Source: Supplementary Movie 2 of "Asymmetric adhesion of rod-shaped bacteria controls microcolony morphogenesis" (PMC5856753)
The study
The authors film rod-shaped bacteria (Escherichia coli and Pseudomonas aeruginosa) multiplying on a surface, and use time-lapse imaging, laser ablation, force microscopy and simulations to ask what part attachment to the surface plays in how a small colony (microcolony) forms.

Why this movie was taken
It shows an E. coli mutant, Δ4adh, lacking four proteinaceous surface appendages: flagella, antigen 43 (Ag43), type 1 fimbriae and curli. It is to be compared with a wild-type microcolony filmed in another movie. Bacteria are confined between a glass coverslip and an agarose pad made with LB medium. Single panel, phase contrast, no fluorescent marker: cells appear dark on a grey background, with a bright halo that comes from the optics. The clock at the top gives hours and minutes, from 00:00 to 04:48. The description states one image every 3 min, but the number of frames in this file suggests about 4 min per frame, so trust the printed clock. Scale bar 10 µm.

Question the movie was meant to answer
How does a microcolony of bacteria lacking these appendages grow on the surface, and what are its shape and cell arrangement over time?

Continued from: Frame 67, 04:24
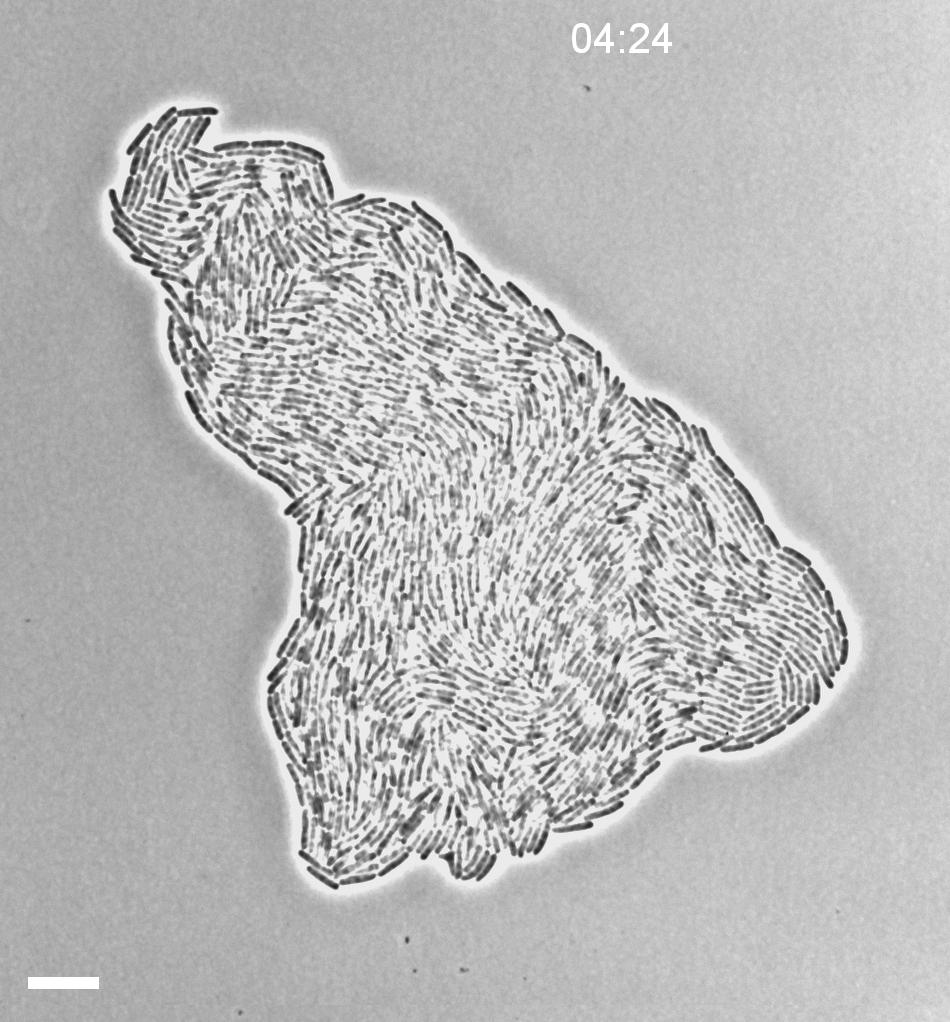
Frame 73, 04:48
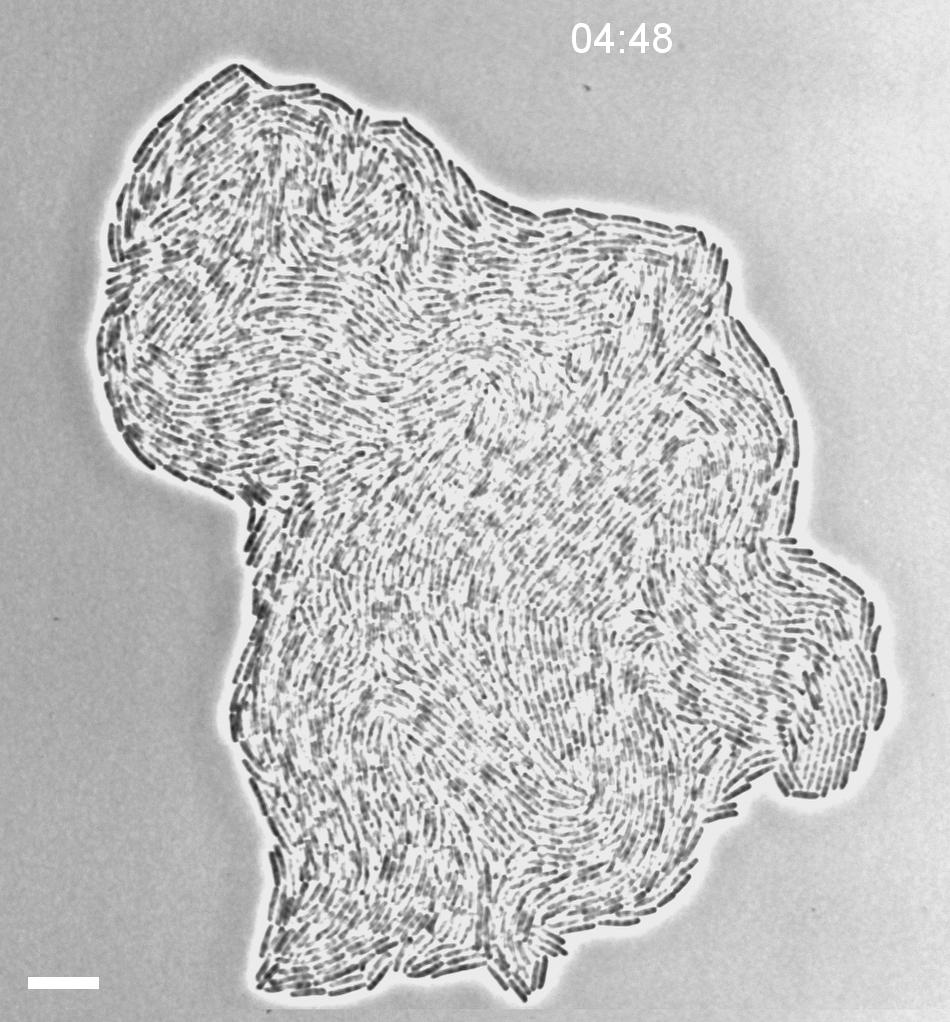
The colony now turns from a slender body into a broad, lobed, multilayered mound. Its footprint grows about 1.5-fold in 24 minutes, still below the roughly 1.9-fold expected from a 25-minute doubling, so some growth probably continues to enter upper layers. By 04:48 overlapping rods fill much of the former head hook; mainly rim patches and the outer side lobe look single-layered.

Growth now swells the neck from about 45 to nearly 80 µm across. Its flank bulges into a shoulder, leaving the side lobe set off by notches. The hook folds nearly shut by 04:28, and a new cleft beside it opens at 04:32, then fills by 04:48. Buckling at the rim thus keeps making gaps that growth closes. Inside the tailward half, curved bundles swirl around one another, probably because growing domains shear and rotate their neighbours.

Without these four appendages, the clone therefore stays cohesive, locally aligned and able to layer; steric confinement may suffice, though other adhesins remain possible. Its slenderness fades as it thickens: it is now about 1.4 times as long as wide.

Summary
The clone grows because every rod elongates and splits at mid-cell; new poles push against each other, while drag from glass and agarose resists. The founder's daughters slide side by side, giving four cells by 00:36. These first lengthen as a two-cell-wide file, from about 13 to 21 µm between 00:48 and 01:04. Doubling takes about 25 minutes, reaching roughly sixteen cells by 01:24 and 350 by 03:12.

As axial load presumably builds, pole-to-pole contacts hinge, first at the tail by 01:08; bundles fold into Vs on both flanks by 02:24. Rods align into a block toward the head but fold sharply toward the tail by 02:36, and clefts open and refill.

Around 03:12 to 03:20 the crowded interior begins lifting into a second layer, which fills most of it by 03:48, and footprint growth slows. Thereafter the clone spreads and thickens, ending at 04:48 as a lobed, multilayered mound about 130 by 110 µm. Forces are inferred throughout; none were measured here.

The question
E. coli Δ4adh grows quickly as one connected clone, slender at first, then broader. Its four-cell array at 00:48 is about 13 µm long and two cells wide; by 02:36 the colony is a 50 µm single layer, aligned toward the head and folded toward the tail. The 03:48 frame shows layering inside a single-layered margin; 04:48 shows a broad mound with swirling local alignment and mostly rim-parallel edge rods.

The wild-type movie gives a direct comparison. The wild type also forms a four-cell array, folds, and doubles in about 25 minutes. At the same footprint, however, it is rounder: 17 against 27 µm long at about 80 µm², and 43 against 51 µm at about 630 µm². Its rods first overlap by about 620 µm² (03:04), those of the mutant not clearly until about 1,800 µm² (03:12), apart from isolated dark spots from 02:52 (1,000 µm²). So these appendages are unnecessary for alignment, folding or layering, but their presence goes with rounder colonies that layer at a smaller size. One colony of each strain cannot establish this; replicates and matched pads are needed.

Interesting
1. Sisters slide side by side without Ag43. Steric pushing, agarose pressure or remaining polar grip could suffice. Elsewhere, more than 90% of daughters slide on agar but fewer than 3% of arrangements are parallel on hyaluronic acid gel, and single flagellar or curli mutants still slide (PMC2818839), so contact with the substrate matters. The sliding is clear here, its cause uncertain. Cutting the sister contact by laser, varying pad stiffness and removing remaining surface polysaccharides would separate these.

2. The two ends behave differently. Between 02:36 and 03:48 the head advances about 37 µm over the glass and the tail about 16 µm, while debris stays put. An early chance fold could be amplified by growth, or the tail could be gripped locally. The asymmetry is certain for this clone; generality is unknown. Lineage tracking across many colonies and ablation behind the tail would test this.

3. The mutant holds a single layer to about 350 cells, probably because weaker grip lets growth slide outward before pressure lifts the agarose. Yet other E. coli layer at about 250 cells on 1.5% agarose and 500 on 3% (PMC4208374), so pad differences could mimic this. Once begun, the layer spreads faster than its first cells could plausibly multiply, with dark spots ahead of its front, which suggests that many rods are squeezed upward near a shared threshold. I am moderately confident, because phase contrast lacks depth. Three-dimensional imaging of both strains on the same pad would show who lifts, and when.

